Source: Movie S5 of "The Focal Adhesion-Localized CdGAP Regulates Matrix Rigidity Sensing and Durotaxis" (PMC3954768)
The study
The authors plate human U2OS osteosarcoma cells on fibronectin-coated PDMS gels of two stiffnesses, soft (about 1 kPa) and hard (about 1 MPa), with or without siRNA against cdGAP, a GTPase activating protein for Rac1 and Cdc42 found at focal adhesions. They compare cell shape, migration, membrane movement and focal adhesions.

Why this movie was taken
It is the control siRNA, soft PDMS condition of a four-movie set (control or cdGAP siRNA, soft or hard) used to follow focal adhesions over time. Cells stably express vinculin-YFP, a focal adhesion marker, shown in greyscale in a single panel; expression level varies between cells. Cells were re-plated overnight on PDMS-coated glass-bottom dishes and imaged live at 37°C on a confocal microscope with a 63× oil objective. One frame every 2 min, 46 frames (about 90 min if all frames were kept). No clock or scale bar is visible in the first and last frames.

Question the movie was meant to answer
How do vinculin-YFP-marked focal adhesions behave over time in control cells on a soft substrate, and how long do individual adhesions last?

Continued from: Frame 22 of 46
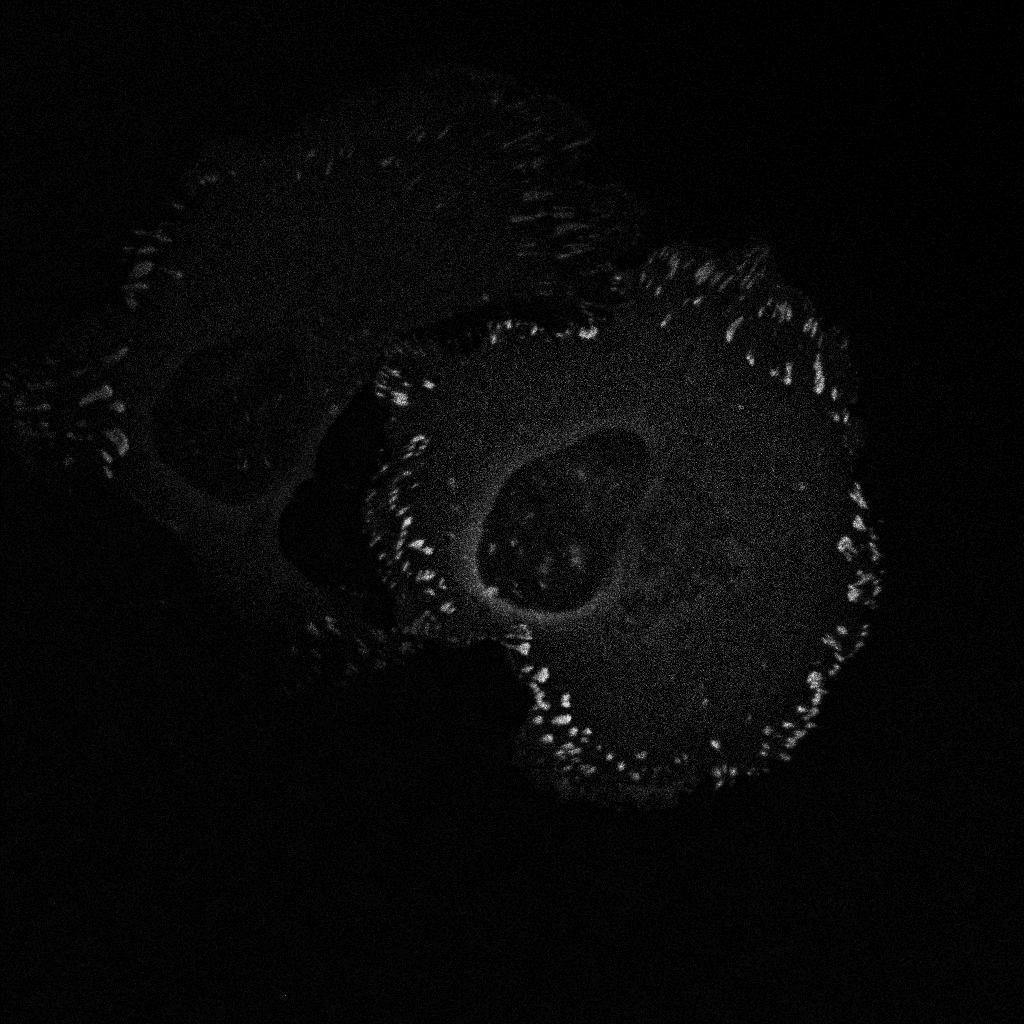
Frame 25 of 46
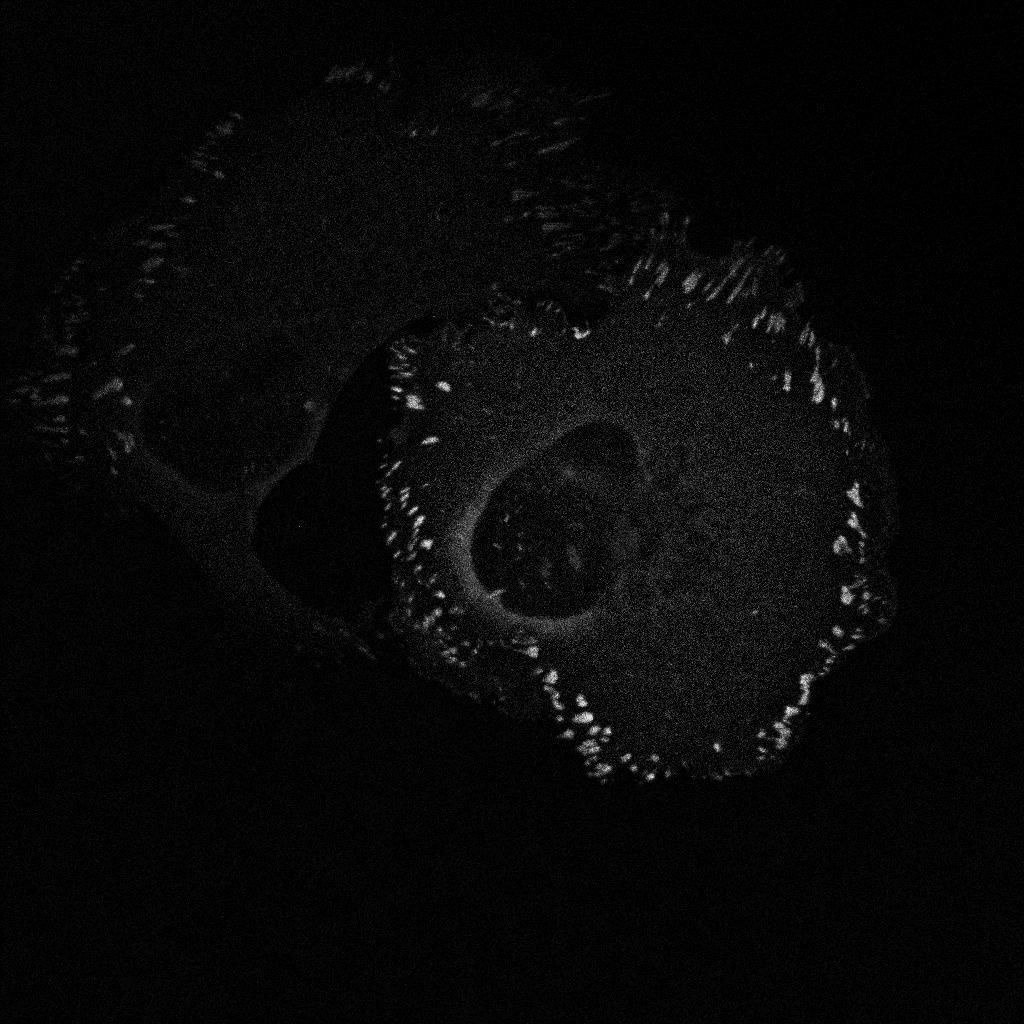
The brighter cell is contracting its lower lobe while sending protrusion into places where it was held back. Its bottom sheet collapses within about 2 min, leaving plaques almost at the edge, and both lower flanks again draw inward. Meanwhile a nearly bare sheet fills the notch beside the flank facing the neighbour, bridging two plaque-lined margins. Actin there probably advances between anchors without yet building loaded adhesions. Another thin apron opens on the opposite, free flank by 48 min, with small patches in its lower part. At the upper lobe, the stall was temporary: bare membrane advances first, then vinculin streaks lengthen beneath it.

The dimmer cell looks increasingly polarized away from its neighbour. It plants new adhesions along its upper and far-side margins, linking them with its far-end anchor, while the patches near its lower contact largely disappear and that region thins into a tail-like strip. The gap widens as its inner edge recedes, probably through myosin-driven retraction after those contacts weaken.

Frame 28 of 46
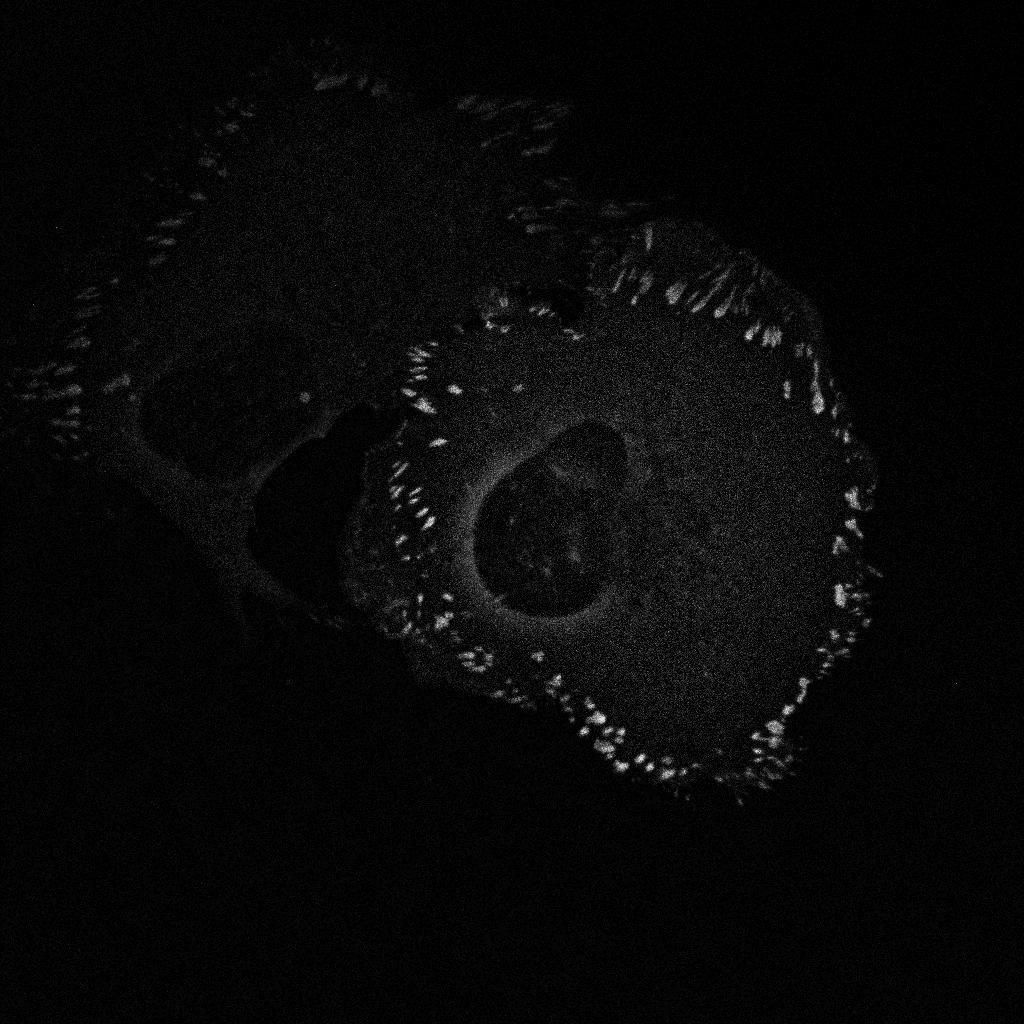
Both cells now reclaim part of the gap, while the brighter cell goes on using short-lived protrusions to test its rim. Between 52 and 54 min the brighter cell throws a ruffled, largely plaque-free lobe toward its neighbour; the plaques behind it keep creeping inward, opposite to the advance, so actin probably pushes membrane out past anchors that are themselves being pulled back. The dimmer cell meanwhile spreads into the upper gap, partly reversing its recession, while its tail tip draws back.

At the notch, the bare sheet first contracts, then small vinculin patches line its rim and a ring-like cluster forms by 52 min and persists. This bridge is now becoming adhesive. The ring could be a rosette of adhesions, but vinculin alone cannot identify it as podosome-like.

A bottom sheet appears and withdraws within about 4 min, leaving fine peripheral patches, and the free-flank apron shrinks. At the upper lobe, a broad bare lamella spreads beyond bright streaks that persist as anchors.

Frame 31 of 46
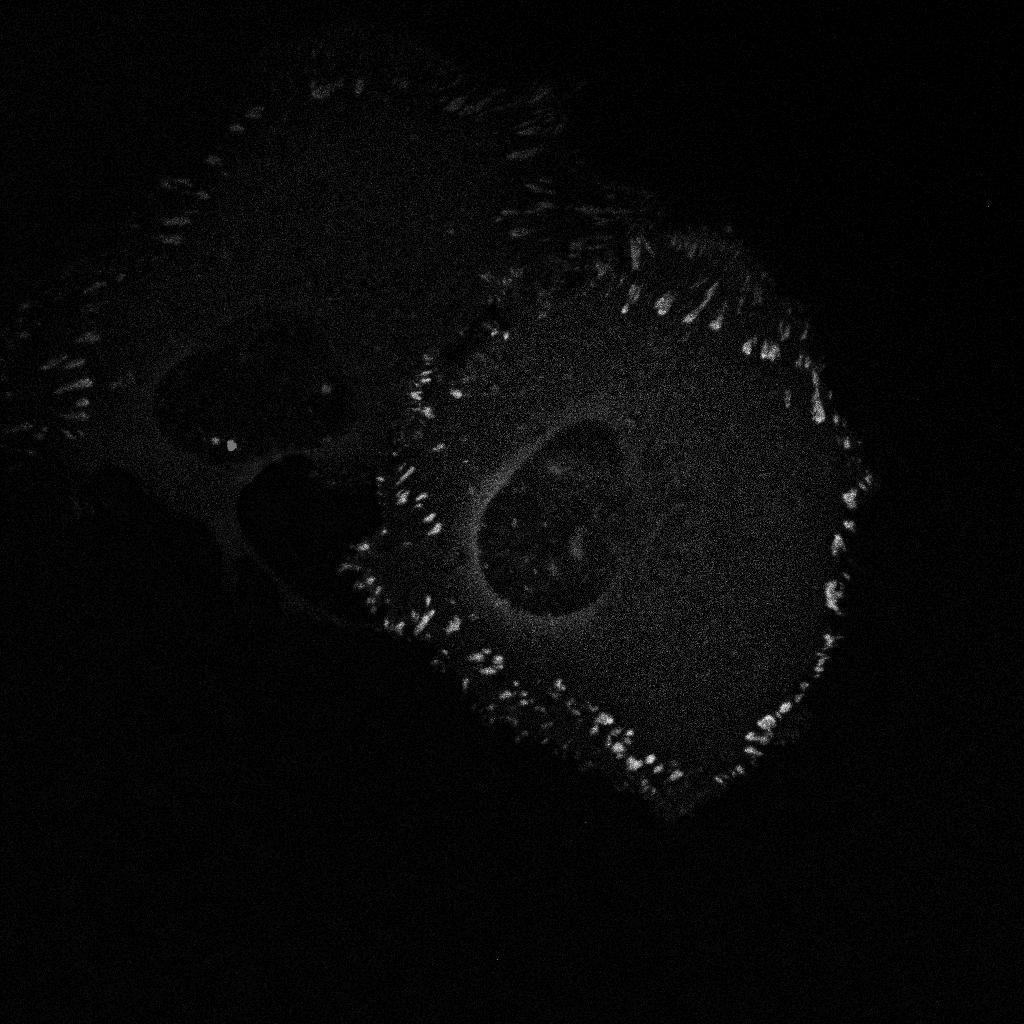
The brighter cell is securing ground on two of its newest protrusions, with vinculin again trailing the membrane. At the notch, a nearly bare sheet bulges outward at 56–58 min, and by 60 min scattered small patches fill it. The ring-like cluster behind them persists but closes up, so it has lasted at least 8 min without spreading as some podosome rosettes do. The lobe facing the neighbour draws in its upper part while plaques brighten at its lower tip, probably because contacts formed there resist retraction.

At the upper lobe, the bare lamella gains a fringe of fine streaks by 60 min, while several bright inner ones shrink. On the free flank, the apron folds back and plaques line a smoother edge, suggesting tension along that margin. The long streak at the upper free corner, now more than 30 min old, keeps sliding inward along its axis with the plaques around it. Movement therefore need not mean turnover, and adhesion lifetimes differ markedly within one cell.

The dimmer cell extends a faint lamella at its top and, with its neighbour, nearly closes the upper gap; its far-end streaks remain anchored.

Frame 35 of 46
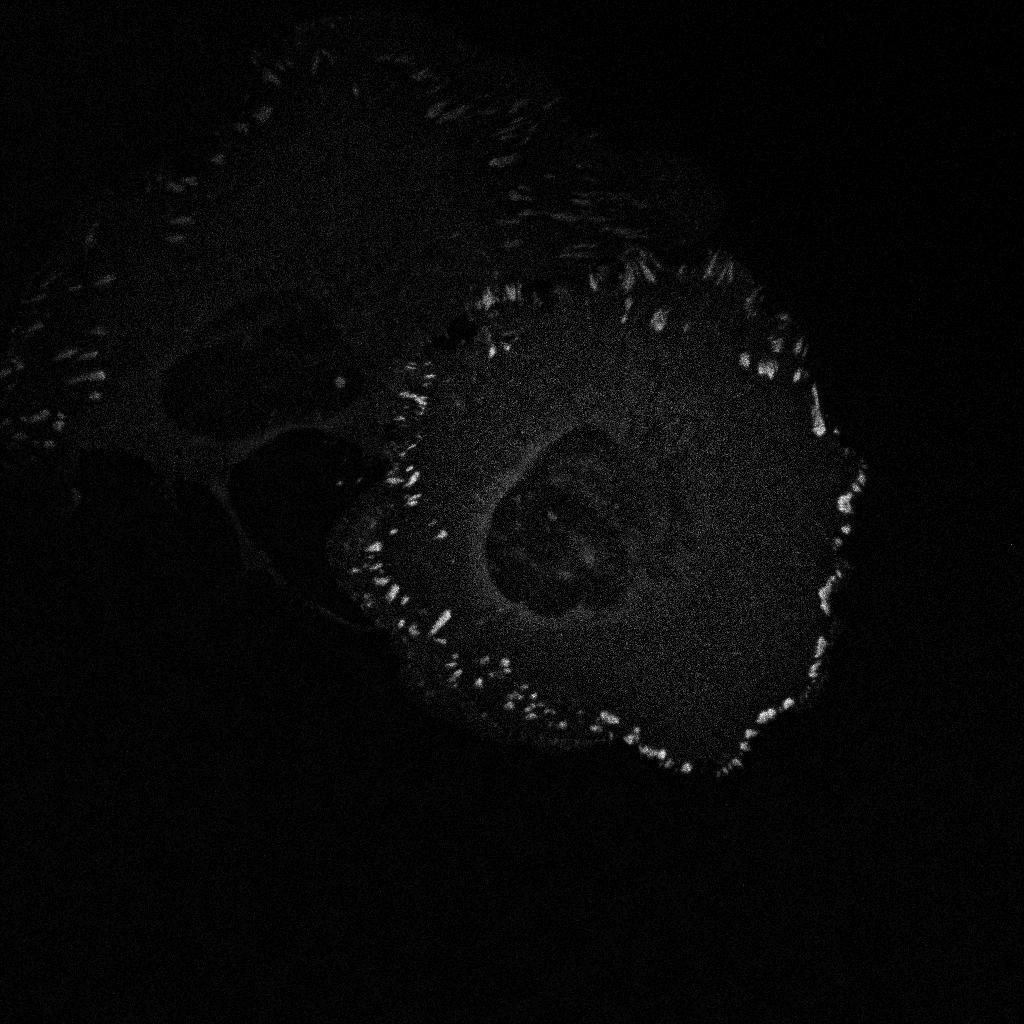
The brighter cell pulls in, and then begins a new round of protrusion from its lower flank. Between 60 and 64 min its bottom tip collapses and the fringe of small patches at the notch condenses into fewer, clearer plaques near the edge. By 68 min a broad, almost bare sheet has pushed past them, and a smaller one has formed at the lobe facing the neighbour. Myosin-driven retraction probably prunes weak contacts, while surviving adhesions anchor renewed actin assembly. The ring-like cluster loosens into separate patches by 68 min, giving it roughly 14 min.

The upper lobe withdraws its lamella and loses several large inner streaks, yet the long streak at the upper free corner persists and keeps sliding inward. On the lower free flank, plaques align along the edge, suggesting a tensed peripheral bundle. Several of them are survivors of the second row laid down around 12–18 min, now more than 50 min old and carried inward as the edge drew back to meet them.

The dimmer cell advances a lamella past this withdrawing lobe, above many fine parallel streaks. The upper gap, closed at 62–64 min, reopens beside the contact by 66–68 min. Contact-induced repulsion could contribute, but is unproven. Its top also gains patches, while the far-end anchor endures.

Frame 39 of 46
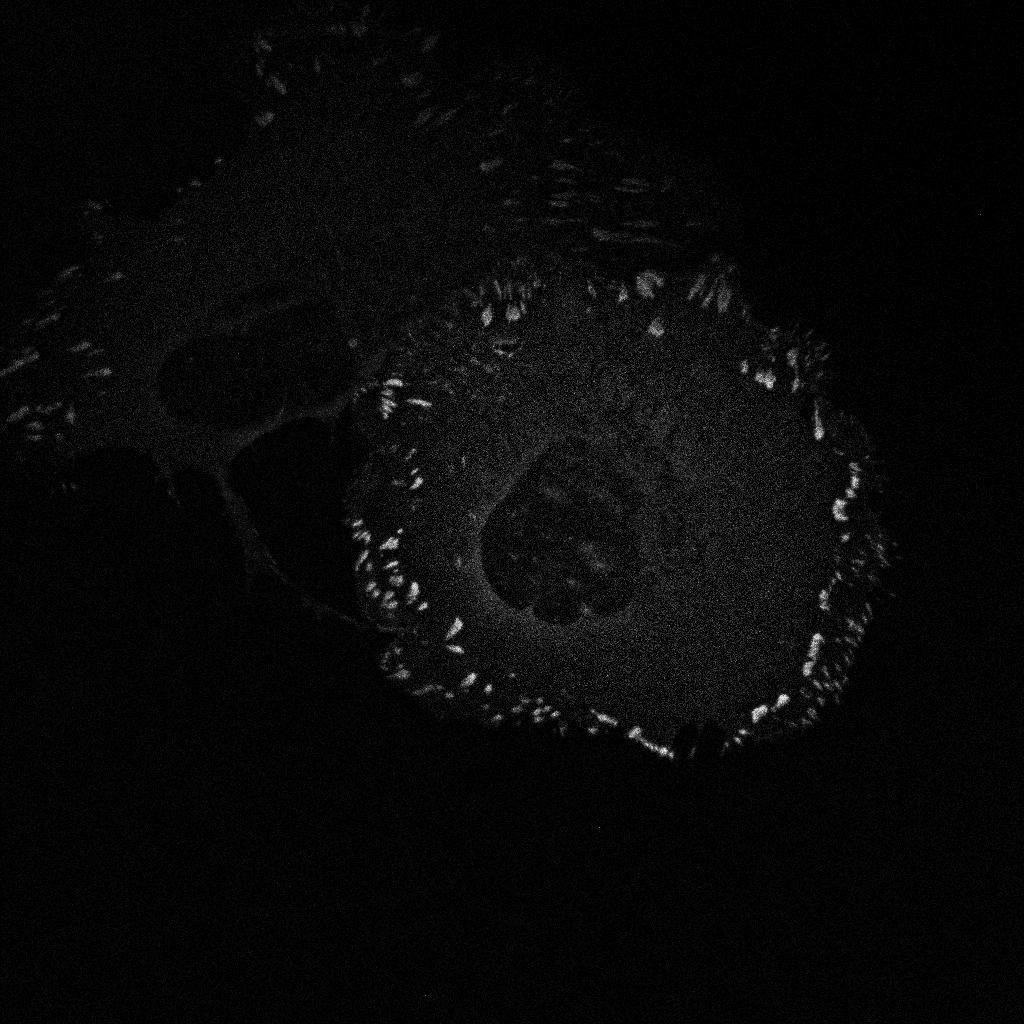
The brighter cell converts its free flank from a tensed, plaque-lined edge into a fresh adhesive margin. Bare sheets bulge past the aligned plaques at 70 min and merge into a broad lamellipodium by 72; faint patches appear there at 72–74 and become a row of short streaks by 76. The older plaques stay behind, so vinculin recruitment trails protrusion by only about 2–4 min without immediate loss of the old anchors. Fine streaks follow a new lamella at the upper free corner too, where the long streak still persists, though shortened, about 50 min after it formed.

On the flank facing the neighbour, the sheet seen at 68 min partly draws back, leaving clustered plaques near its rim. The bottom tip also recedes, probably under myosin pull.

The small upper gap between the cells closes by 76 min and fine streaks fill the area, although overlap hides which cell owns them. In the dimmer cell, parallel streaks lengthen beside the contact, consistent with maturation along actin bundles, while its far-end anchor remains.

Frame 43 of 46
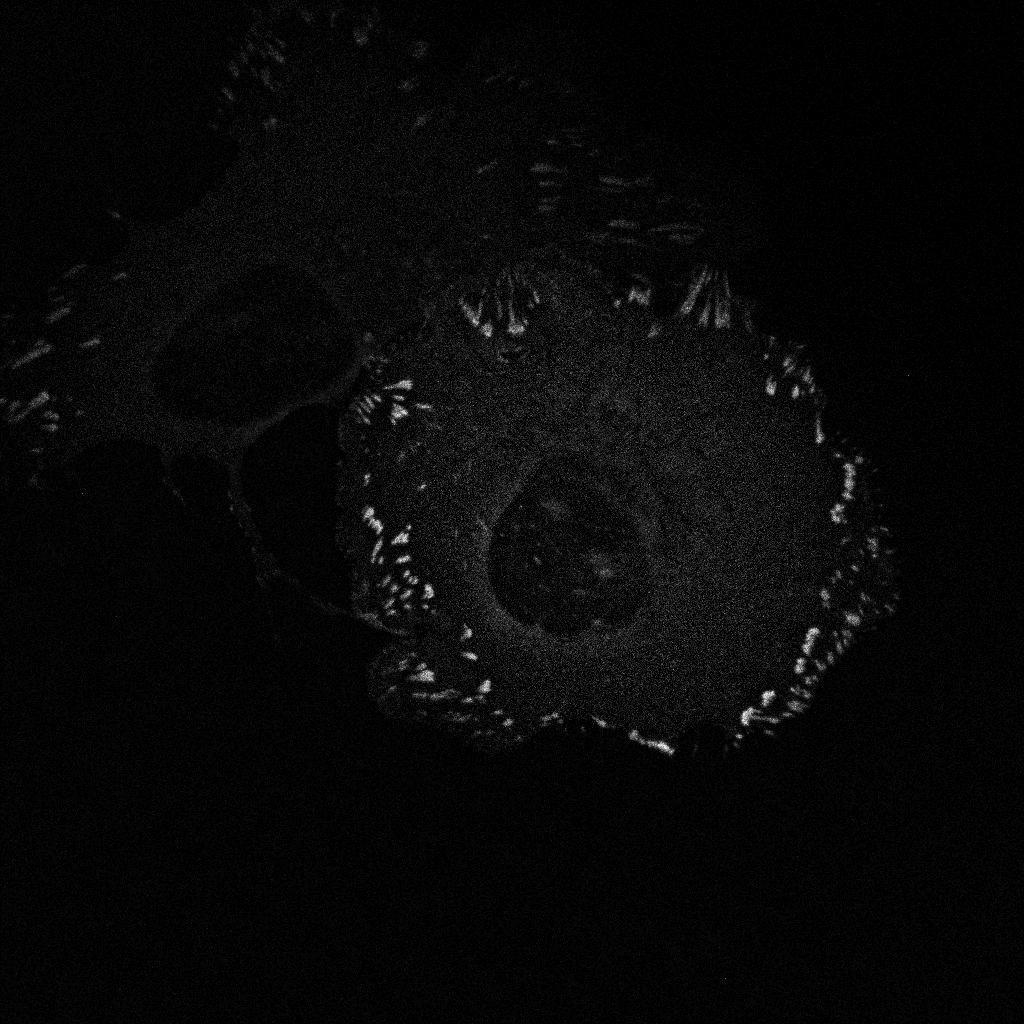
The brighter cell now loads its upper adhesions while its lower rim goes on probing. At both ends of the upper lobe, vinculin patches lengthen over about 8 min into fans of streaks pointing inward, as expected if contacts mature along actin bundles under myosin pull. Between the fans, older plaques shrink. Behind one fan a small lens-shaped vinculin outline persists, of unknown nature. The fine streaks near the upper contact largely vanish by 80 min as a narrow gap reopens beside the brighter cell; it has nearly closed again by 84, so the contact flickers.

At 82 min a nearly bare sheet bulges from the free flank, and small patches dot it by 84, repeating the 2 min recruitment lag. Other sheets widen at the lower corner and along the flank facing the neighbour. Plaques on both lower flanks creep inward while the bottom streak stays put. The long upper-corner streak, after sliding for most of its life, now holds its inner end in place as its outer part thins; it is nearly an hour old.

The dimmer cell plants parallel streaks along its upper outer margin, while the margin between there and its far-end anchor loses patches and draws in, probably under tension.

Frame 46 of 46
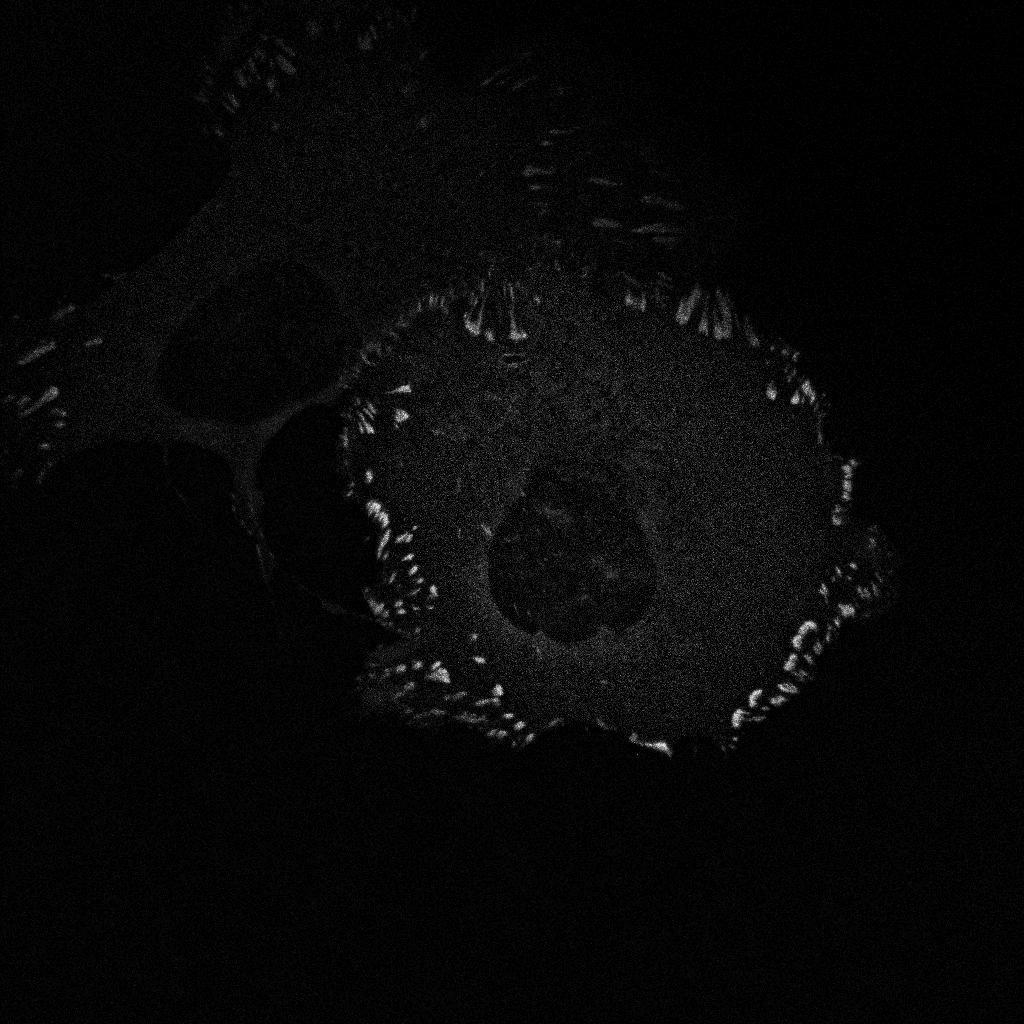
The brighter cell ends the movie by consolidating tested ground: it withdraws unsupported membrane while vinculin gathers where the edge holds. On the flank facing its neighbour, a thin margin retreats almost to the plaques, whereas the lower corner keeps its protrusion and faint patches there resolve into many distinct ones. On the free flank, the upper apron withdraws, but a bulge below stays out over a cluster of patches. Lower-flank plaques creep inward again as the bottom streak holds still, so local actomyosin tension or gel yielding fits better than drift. Both upper fans persist, and small streaks now line the margin beside the neighbour. The long upper-corner streak fades to a thin remnant, about an hour after it formed.

The dimmer cell keeps its far-end anchor and adds patches at its top, while the margin between straightens, probably under tension, and its tail strip thins and retracts.

Adhesion fates thus range from patches lasting minutes to plaques that survive for more than an hour while sliding inward; some of those on the free flank are still present. Attributing this to softness or cdGAP needs the companion movies.

